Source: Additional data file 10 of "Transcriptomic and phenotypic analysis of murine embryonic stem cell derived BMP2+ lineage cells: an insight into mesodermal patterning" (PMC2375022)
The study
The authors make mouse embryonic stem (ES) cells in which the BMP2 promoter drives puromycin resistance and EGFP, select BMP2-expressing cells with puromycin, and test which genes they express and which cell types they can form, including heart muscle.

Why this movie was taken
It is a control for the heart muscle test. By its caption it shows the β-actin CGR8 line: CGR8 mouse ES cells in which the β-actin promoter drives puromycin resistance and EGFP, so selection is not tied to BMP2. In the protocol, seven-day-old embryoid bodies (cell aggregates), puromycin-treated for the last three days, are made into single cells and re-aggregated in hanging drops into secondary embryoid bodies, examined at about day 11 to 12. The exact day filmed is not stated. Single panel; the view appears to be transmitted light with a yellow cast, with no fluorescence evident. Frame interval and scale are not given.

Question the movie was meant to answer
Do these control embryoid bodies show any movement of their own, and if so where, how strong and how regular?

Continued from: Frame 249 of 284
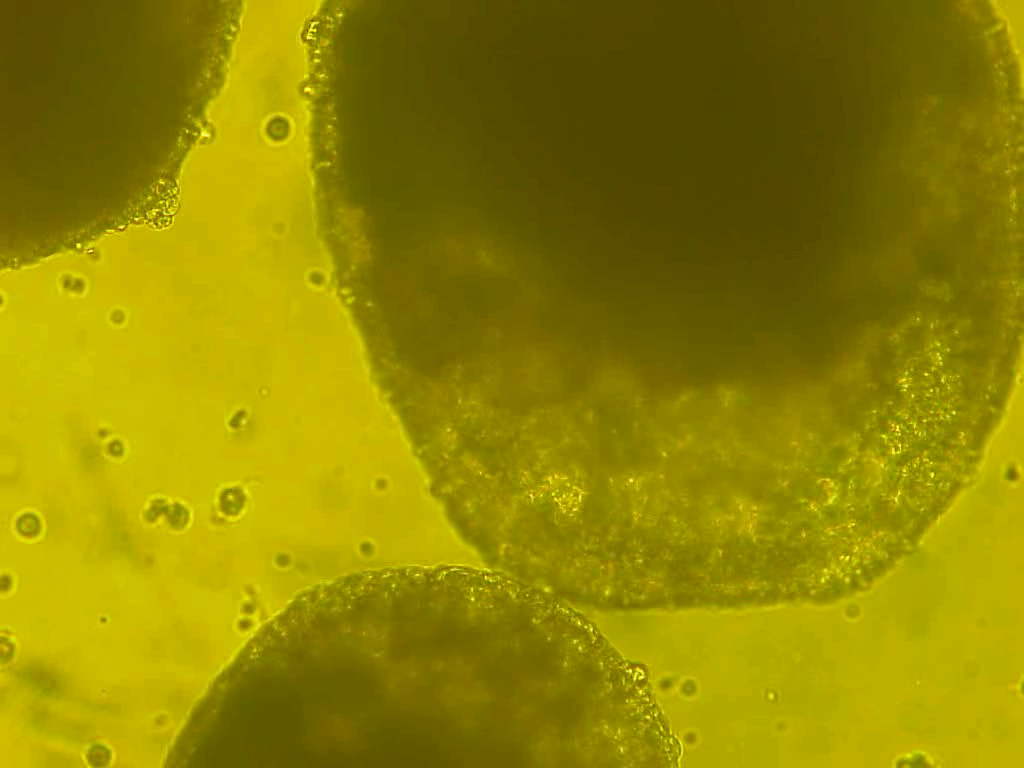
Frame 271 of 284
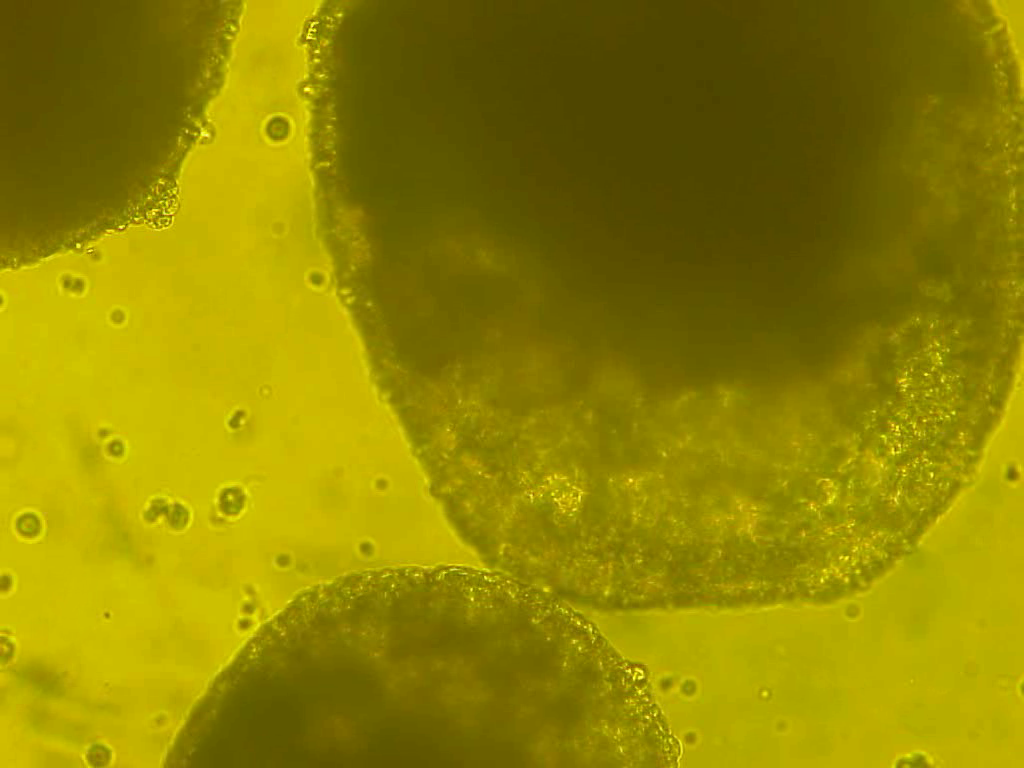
The large body makes no contraction in this stretch, and its pause now reaches 43 frames since the beat at frame 228. With earlier intervals of 18 to 25 frames, one beat around frames 246 to 253 is missing. The tissue was very still there, without even the faint shimmer that might hide a weak contraction. This is the second such gap, so an occasional failed beat appears to be part of this rhythm. Failure of the pacemaker to fire and failure of the impulse to spread would look alike here, and a brief beat lost between stored frames cannot be excluded.

A slight shimmer in the last few frames is shared by the other bodies and lacks the beat's direction. Fine specks continue to creep past the resting tissue, so the pause is a real stop of the muscle and not a stalled recording.

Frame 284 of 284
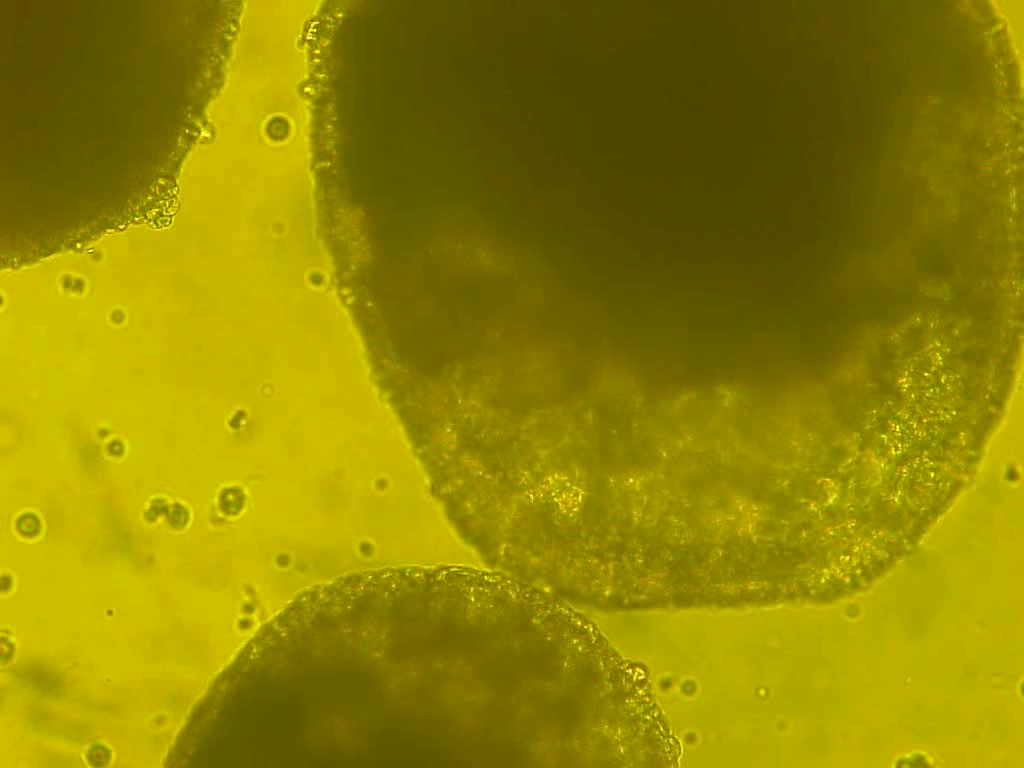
The large body beats again at frame 272, 44 frames after the previous contraction, about twice the usual interval. The thin end is drawn toward the dense core and the refractile flank swings outward as strongly as in earlier beats. The tissue is back at rest by about frame 275 and stays there to the end. A full-sized beat after a gap of two cycles again suggests that the rhythm survived a missed beat.

So this control does move by itself. The visible site is the translucent end and flank of one body; the strength is about a tenth of a shed cell's width; and the rhythm is roughly one beat every 20 frames, variable, with two gaps. Rhythmic shortening makes heart muscle the likeliest source, as mixed β-actin-driven survival would allow, though no marker shows it. The other two bodies show no beat, and the contractile cells may lie in the dense core, where movement cannot be followed.

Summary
Secondary embryoid bodies are rebuilt from dissociated cells that stick together, sort and differentiate. Because β-actin is active in nearly all cell types, puromycin selection here should keep a broad mix of lineages rather than BMP2-expressing cells. In other mouse ES cultures, cardiomyocytes begin to beat at about day 10 to 12 (PMC5347996). Pacemaker activity spreads through gap junctions, and calcium-driven sarcomere shortening pulls on neighbouring tissue.

Three compacted bodies are partly in view. The largest, with a dense core and a translucent granular end, beats weakly: at frames 2, 22, 41, 61, 79, 115, 137, 160 to 161, 183, 208, 228 and 272 the thin end is drawn toward the core and the refractile flank swings outward, then recoils within one to three frames. The smaller and third bodies and the shed cells do not move with it. Fine specks creep steadily toward the large body from both sides, probably by slow convection, and do not rock with the beat. Real time is unknown.

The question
Yes: one of the three bodies moves by itself, and the movie answers where, how strong and how regular fairly clearly for the tissue in view. The site is the large body's translucent end and flank, with the far upper rim edging toward the thin end; the source could be there or in the dense core, which cannot be followed. The strength is low, about a tenth of a shed cell's width. In the paper's BMP2+ movie without the green filter, repeated movement involves nearly the whole outer zone of a body and spans about twice as much of the frame, but magnification is not given. The rhythm is about one beat every 20 frames, ranging from 18 to 25, with gaps of 36 and 44 frames (79 to 115, 228 to 272) that look like single missed beats. A faint shimmer shared by all three bodies is not contraction. Heart muscle is the likeliest cause, but no marker shows it, and three partly viewed bodies cannot give the line's beating frequency.

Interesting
1. The two long gaps are close to twice the usual interval, as if a pacemaker kept time while one impulse failed to spread. A skipped firing, or a brief beat lost between stored frames, is also possible. The gaps are clear; their cause is uncertain. Faster imaging with a calcium dye, with and without a gap-junction blocker, would separate these.

2. The smaller body stays still although it touches or overlaps the end that moves most. The two are therefore probably not firmly joined and may only overlap in depth. Confidence is moderate, because the pull is weak. Confocal stacks with E-cadherin and connexin 43, and calcium imaging of both bodies, would test this.

3. The movement is largest in the middle of the thin end and differs in direction along the flank, which suggests an off-centre contractile patch turning the tissue slightly as it shortens. Compliant thin tissue dragged by muscle in the core would look similar. Sections stained for α-actinin or cardiac troponin T, matched to a movement map, would locate the muscle.

